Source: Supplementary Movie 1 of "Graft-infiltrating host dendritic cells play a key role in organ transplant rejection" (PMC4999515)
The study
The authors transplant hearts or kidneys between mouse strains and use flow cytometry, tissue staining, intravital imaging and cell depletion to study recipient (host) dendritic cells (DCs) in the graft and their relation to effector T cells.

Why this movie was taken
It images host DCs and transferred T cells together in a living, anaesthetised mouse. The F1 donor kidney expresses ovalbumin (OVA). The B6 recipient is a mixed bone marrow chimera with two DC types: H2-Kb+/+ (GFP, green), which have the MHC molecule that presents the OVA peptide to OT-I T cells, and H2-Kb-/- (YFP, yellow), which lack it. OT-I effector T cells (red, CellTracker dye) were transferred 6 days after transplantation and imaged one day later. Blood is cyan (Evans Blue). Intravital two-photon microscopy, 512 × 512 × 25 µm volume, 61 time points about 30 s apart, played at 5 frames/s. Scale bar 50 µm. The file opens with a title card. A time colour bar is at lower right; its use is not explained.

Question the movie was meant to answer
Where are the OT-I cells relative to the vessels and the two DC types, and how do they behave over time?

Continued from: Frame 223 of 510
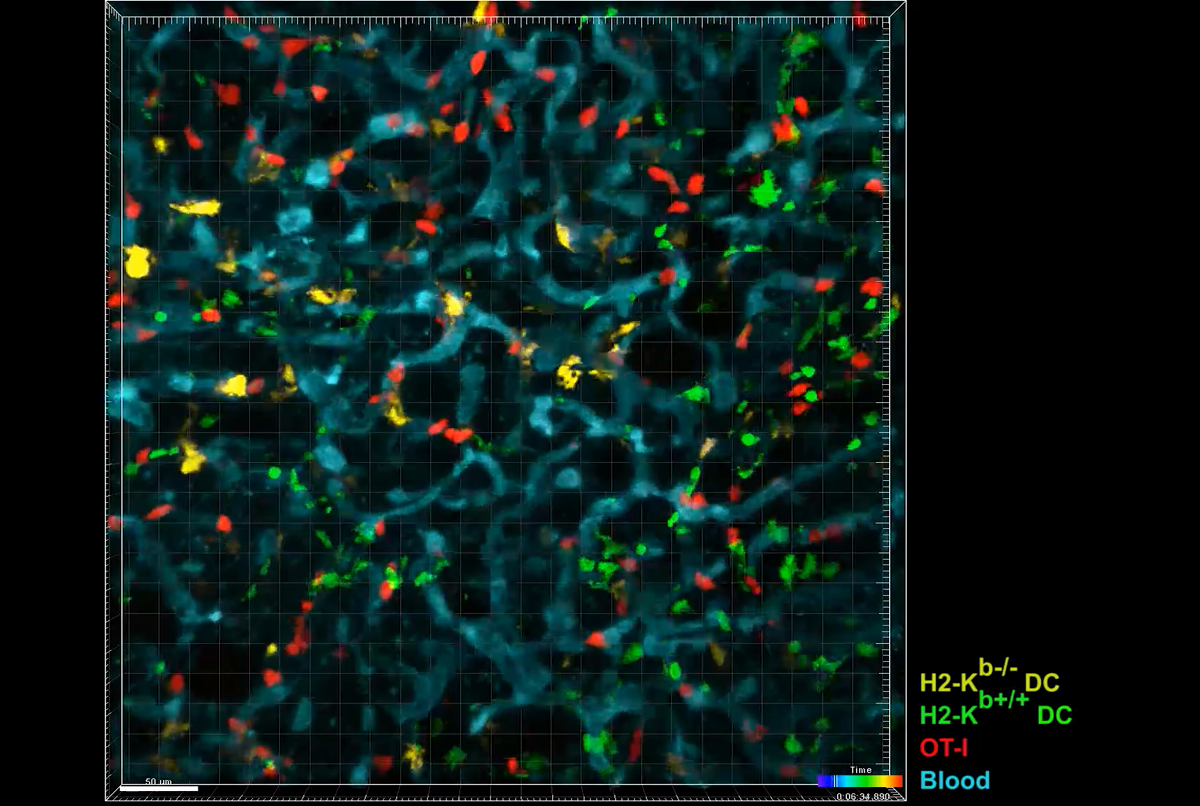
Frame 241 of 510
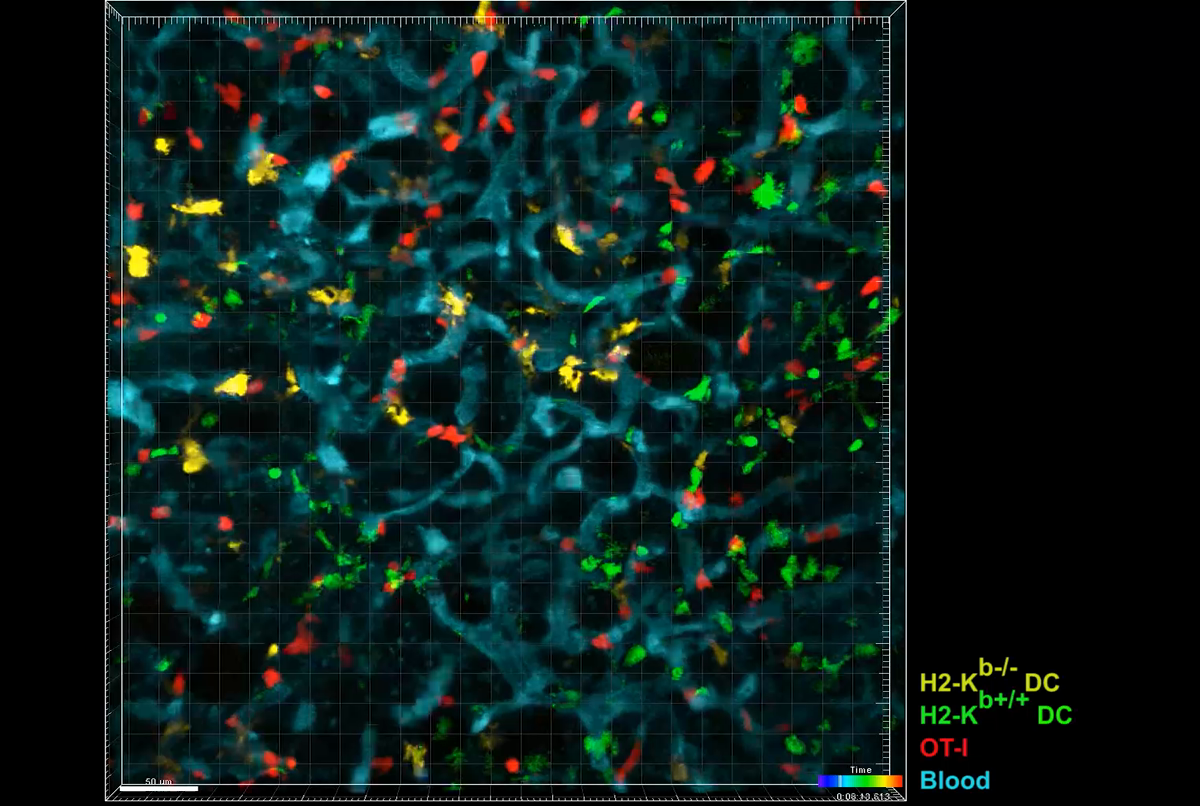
OT-I effectors keep making and breaking short associations while a subset stays put, over about 1.6 more minutes. The upper-right trio loosens: one member moves off by roughly 10 µm as the other two stretch end to end, so that gathering was at least partly transient traffic. Near the top, a crawler advances about 15 µm toward a GFP DC, while another shifts about 10 µm to lie against a dim YFP DC; migration thus brings T cells to both DC types.

The OT-I cell beside the compact left YFP DC has now stayed for at least eight minutes, and another remains among the central YFP processes, so retention does not need H2-Kb on the touching DC. Retention beside GFP DCs is just as long: right of centre, an OT-I cell has kept to the foot of a slender GFP DC since the opening frame, and lower down another settles over a GFP DC. An OT-I cell at a capillary bend also holds, perhaps through endothelial adhesion.

DCs remain anchored but active: a GFP DC right of centre changes from a broad outline to a pointed one, probably extending a process. Fading of the right-hand OT-I group may reflect depth drift rather than detachment.

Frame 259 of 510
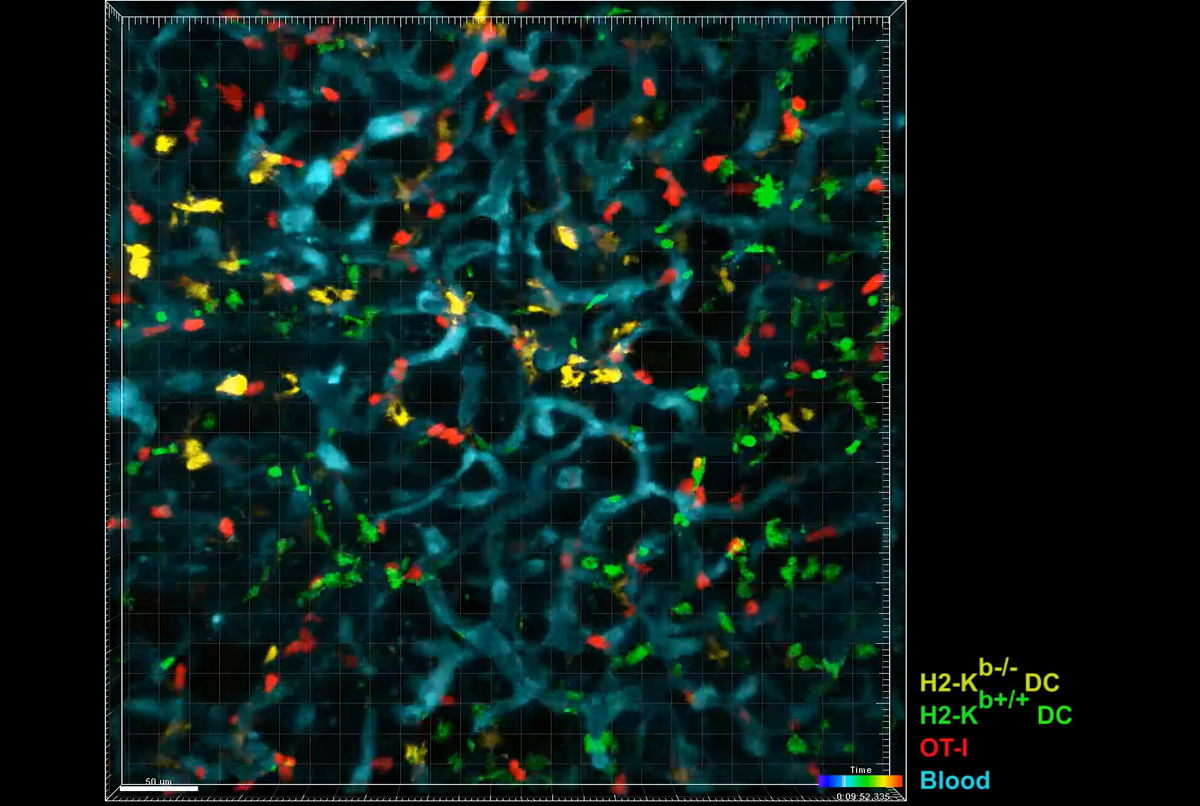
OT-I effectors keep sampling and moving on, and one brief encounter now runs its course. The crawler near the top of the graft that had come up to a GFP DC does not stop there: it travels about 17 µm in 1.6 minutes along the outer edge of a curved capillary, lengthening as it goes, so the vessel's course may be guiding it. If the two cells truly touched, H2-Kb on the DC was not enough to arrest it, perhaps because little OVA peptide was displayed, though they may have passed at different depths.

In the former trio, the departing OT-I cell edges up to a small GFP profile beside a large GFP DC, while the other two bunch together. Meanwhile the OT-I cell beside the compact left YFP DC holds for nearly ten minutes, and the one at the capillary bend also stays.

An OT-I cell brightens next to the central YFP cluster, probably rising into view. The pointed GFP DC shrinks as new YFP profiles appear nearby, so its earlier "process extension" may partly be depth drift.

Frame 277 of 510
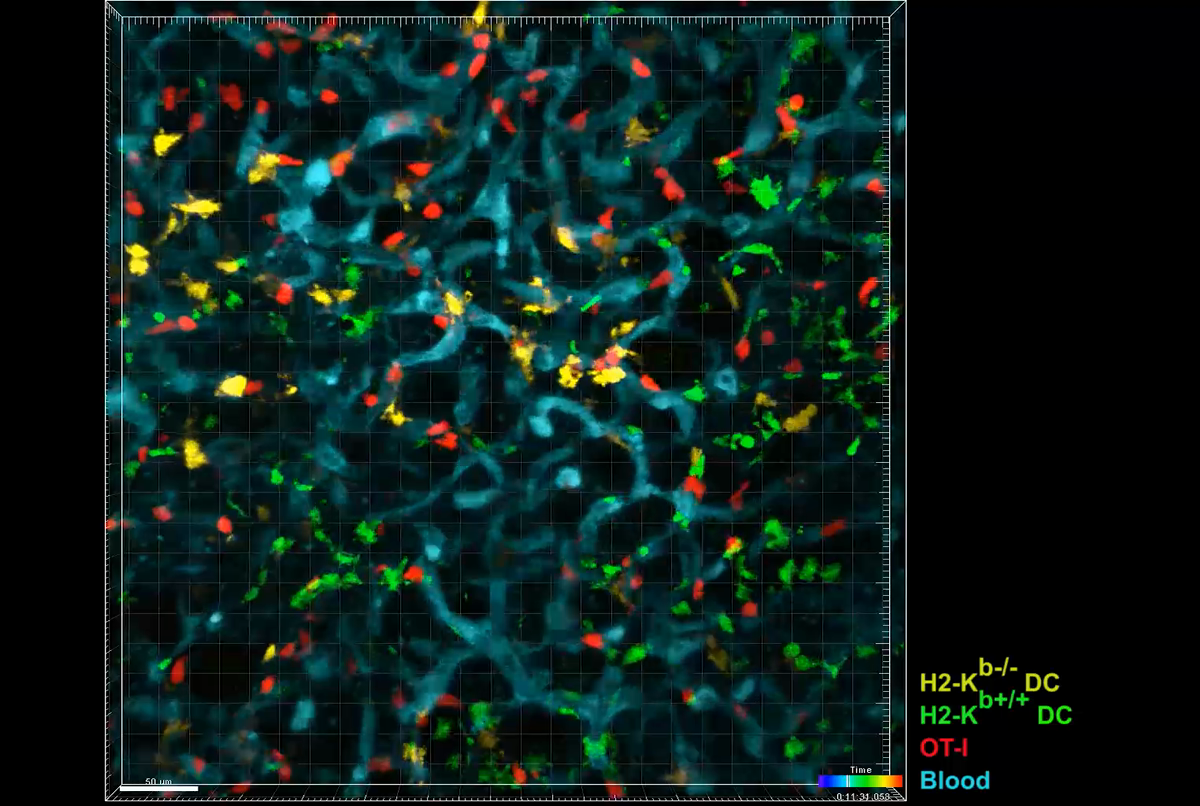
OT-I effectors keep exploring around both DC types, and over these 1.6 minutes the clearest new associations are with YFP DCs. Near the centre, an OT-I cell that was a small patch becomes broader and brighter within the YFP cluster, while above it another brightens over a dim YFP DC as a neighbouring OT-I cell shifts closer. Chemokines or shared interstitial gaps could gather them without H2-Kb on those DCs. The capillary profiles also change, so part of this brightening is probably depth drift.

In the upper left, a crawler moves about 20 µm toward a branched YFP DC. In the former trio, the departing member flattens into a thin strand along the small GFP profile, suggesting it is crawling over or past that DC rather than rounding up in arrest.

The OT-I cell beside the compact left YFP DC has now held for over eleven minutes, but others also persist beside GFP DCs in the lower graft. A faint OT-I signal over a wide upper-left vessel may be an adherent intravascular cell, or one above or below it.

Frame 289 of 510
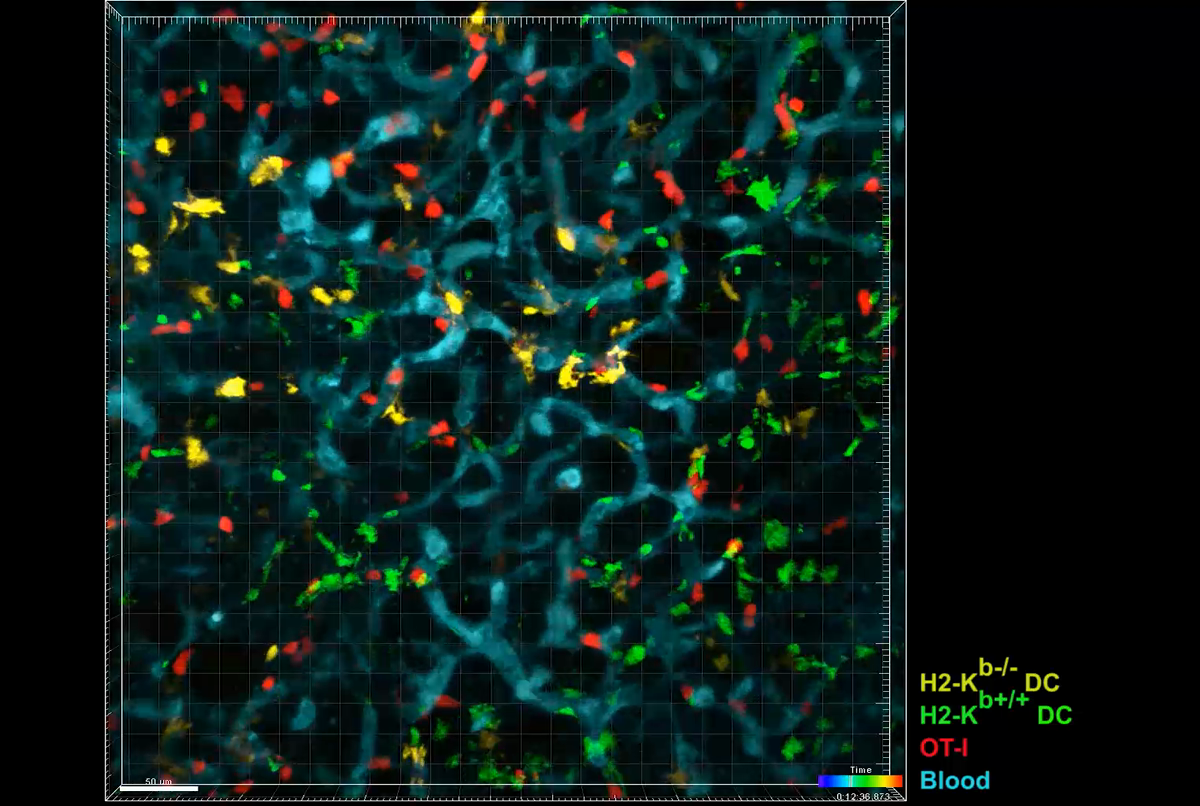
OT-I effectors continue to mix crawling with retention over about 1.1 minutes, and a passage over a GFP DC nears its end. The departing member of the former trio, drawn into a strand along a small GFP profile, gathers into a short body on the far side of that DC, next to a capillary, having approached from the opposite side. This supports crawling past over arrest: the cell stayed mobile through about four minutes of contact. A dimmer OT-I cell just below behaves differently, staying wedged between that DC and the large GFP DC, so one small neighbourhood holds both outcomes. Near the top, the OT-I cell leaving the GFP DC's neighbourhood travels another 12 µm round its capillary.

In the central YFP cluster, OT-I signal shrinks as YFP processes appear across it. The DC may be wrapping the T cell, but nearby capillary profiles change at the same step, so a depth shift is at least as likely. The same caution applies beside the compact left YFP DC: its OT-I neighbour remains after more than twelve minutes, but is smaller and now shows a slight gap, hinting at loosening. Retention near both DC types still gives no clear H2-Kb preference.

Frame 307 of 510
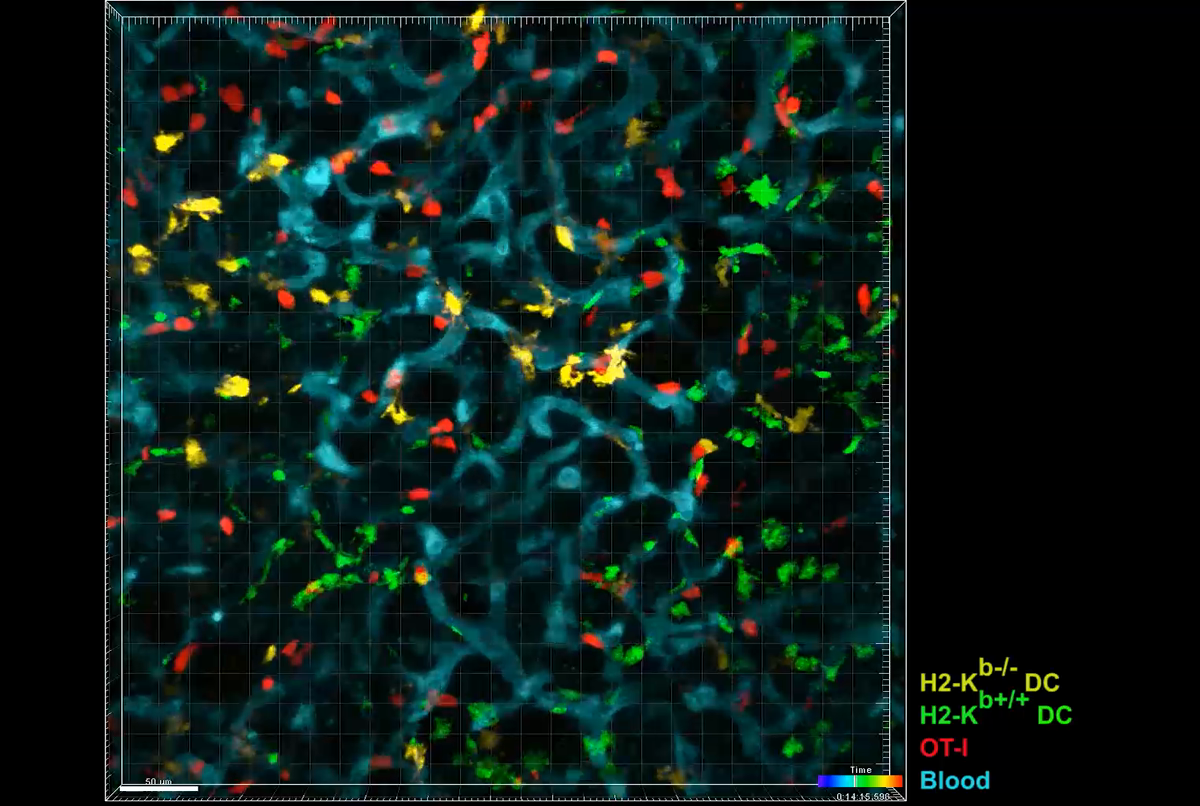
OT-I effectors keep circulating among both DC types, and over these 1.6 minutes contacts around GFP DCs rearrange. Right of centre, two OT-I cells had sat together at the foot of a slender GFP DC; one has now crawled roughly 20 µm along it to its other end, so T cells flank the DC. The mover also touches a YFP profile there, while its partner keeps to the foot, where it has been since the opening frame over 14 minutes ago. That is as long as any YFP contact so far, and recognition of peptide, adhesion or the adjoining capillary could hold it. Beyond the central YFP cluster, another OT-I cell slides roughly 13 µm along a capillary and comes close to a GFP DC.

In the upper left, a crawler travels roughly 18 µm past a dim YFP DC, with no sign of being held. The OT-I neighbour of the compact left YFP DC is lost from view after about thirteen minutes; it was not seen crawling off, so departure or depth drift could explain this.

OT-I signal within the central YFP cluster enlarges again, so its earlier shrinkage was masking or drift rather than departure. The capillary-bend cell persists and overlaps Evans Blue more strongly, fitting, but not proving, endothelial adhesion.

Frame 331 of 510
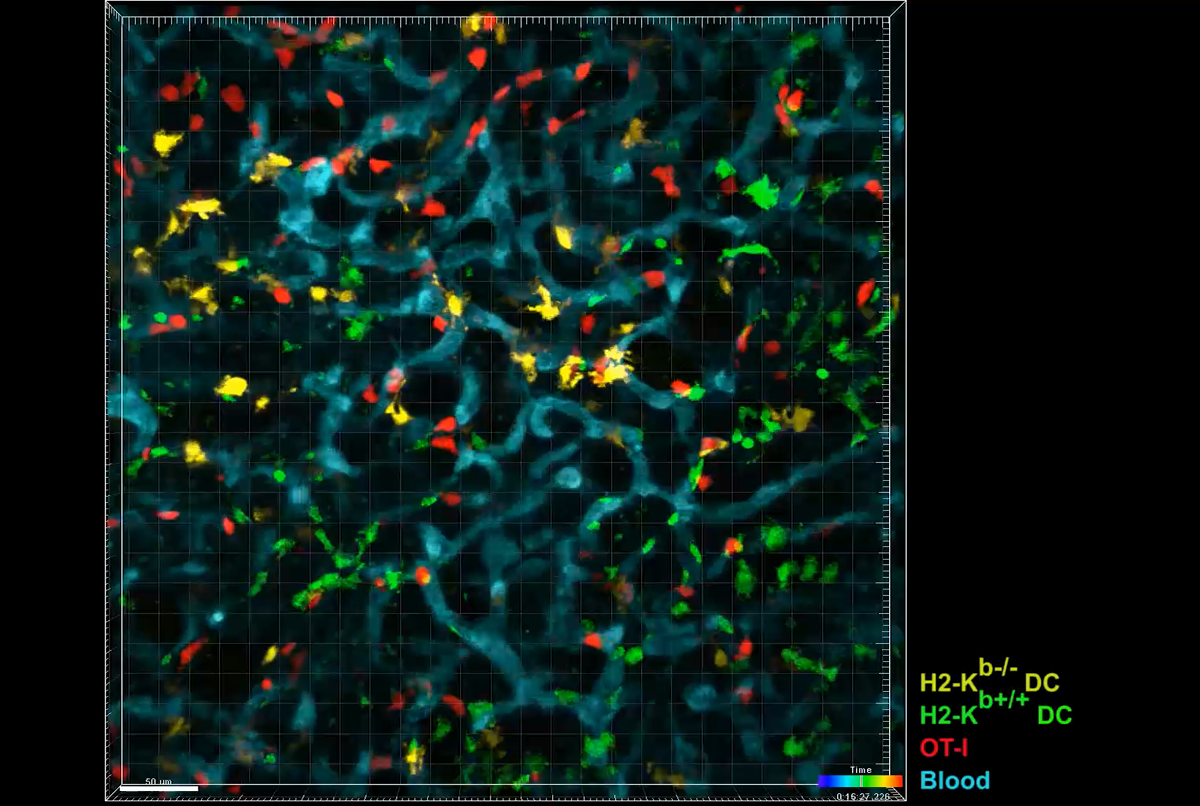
OT-I effectors stay with some GFP DCs while other cells, including a GFP cell, keep migrating. The pair flanking the slender GFP DC right of centre persists through these 2.2 minutes. The lower cell becomes more compact and the upper one broadens over the adjoining YFP profile, so both remain mobile in shape without leaving. Peptide recognition on H2-Kb could hold them, but the shared YFP contact and a neighbouring capillary allow other explanations. Just beyond the central YFP cluster, another OT-I cell advances about 8 µm, shortens and begins to overlap a small GFP profile, perhaps starting to probe it.

A lower OT-I cell travels roughly 20 µm, and a compact GFP cell crawls about 15 µm behind it in the same direction, so not every host DC is anchored. The top crawler covers about 18 µm, still following its curved capillary, while a neighbour keeps a long thin process whose far end thickens. The OT-I cells in the central YFP cluster and at the capillary bend also stay, the latter now met by thin processes from the YFP DC below it. Fading lower OT-I signal coincides with newly visible capillaries, favouring depth drift over departure.

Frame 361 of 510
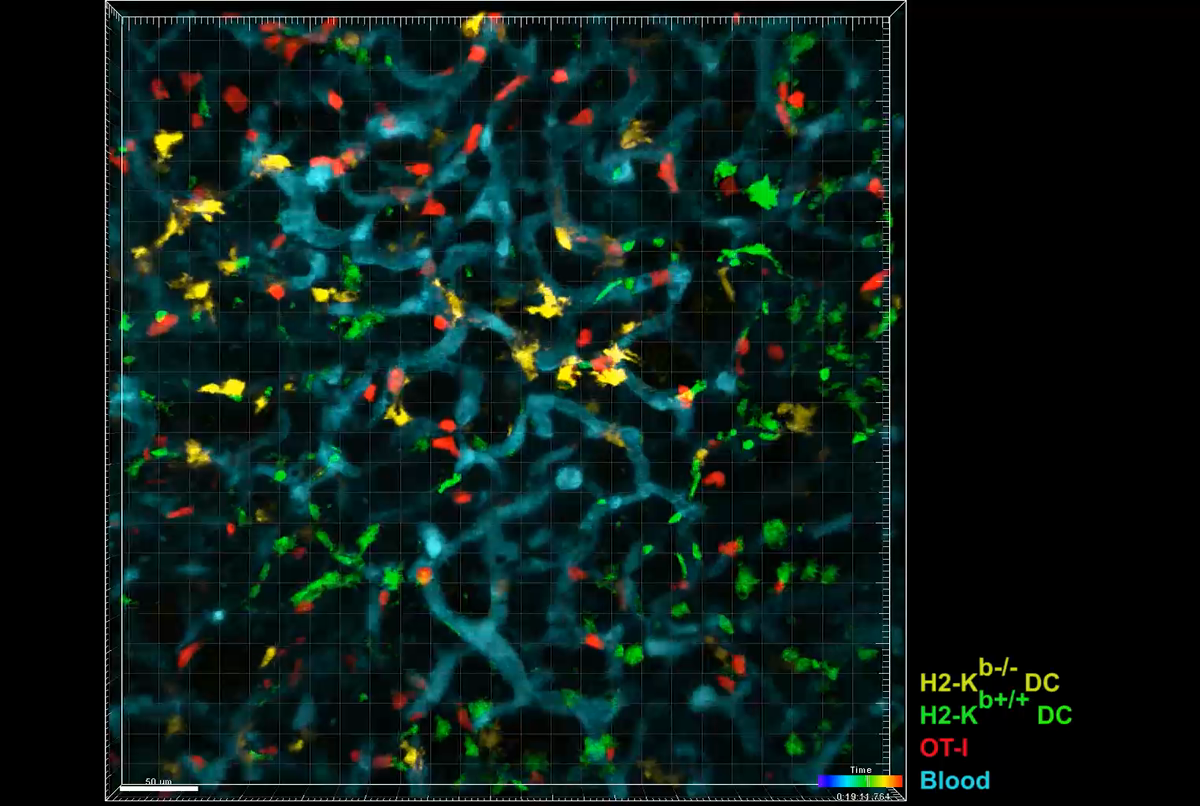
Associations with H2-Kb-bearing DCs dissolve as well as persist, and the pair flanking the slender GFP DC now breaks up over 2.7 minutes. The lower OT-I cell stretches and leaves a small gap, having held at that DC's foot for about 18 minutes since the opening frame, and little of the upper cell remains in view. Such a long hold fits repeated or weak recognition, though the nearby capillary could also have kept it. The OT-I cell that reached the small GFP profile beyond the central YFP cluster now overlaps it broadly, so probing there may be continuing.

The crawling GFP cell advances another 18 µm, about 6-7 µm per minute, toward an OT-I pair below the centre. Near the top, an OT-I cell pours its body into its long process and moves back the way it had come, a reversal typical of amoeboid T cells. Above the YFP cluster, a slender GFP profile overlapping Evans Blue lengthens along a capillary, a DC process or a cell in or on the vessel. The OT-I cell ahead of it fills the capillary's width and interrupts the dye, as a T cell lodged in the lumen would; in kidney interstitial microvessels T cells are known to crawl inside the lumen before exiting [PMC5821889]. On the left, a compact YFP DC stretches out. The OT-I cells within the YFP cluster and at the capillary bend persist.

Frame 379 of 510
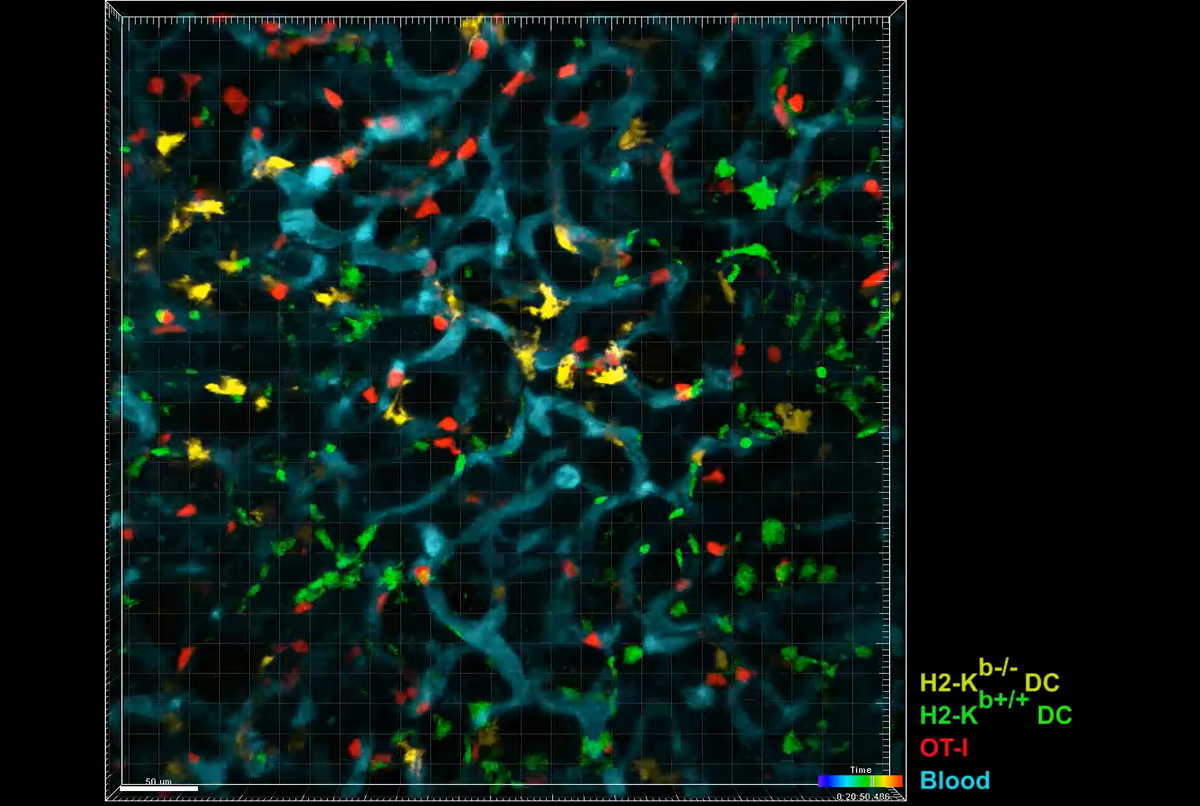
OT-I effectors and host DCs are both moving into new meetings over these 1.6 minutes, and some of the approach comes from the DC side. Below the centre, the slender GFP DC shifts another 13 µm toward a pair of OT-I cells that stay in place, one reshaping with a short projection on the DC's side. Its whole body has moved, so this is a crawling cell rather than a swinging process; whether contact follows is unsettled.

The GFP profile seen lengthening along a capillary merges with a smaller one, gathers into a compact body, then shrinks without disappearing. It may have been a mobile cell rounding up and leaving the imaged depth, so stable process extension now looks less likely.

Near the top, two OT-I cells converge through DC-free tissue, showing that gatherings can arise from migration alone. The OT-I cell overlapping the small GFP profile beyond the YFP cluster persists for over four minutes, compatible with probing, but those in the YFP cluster and at the capillary bend persist too.

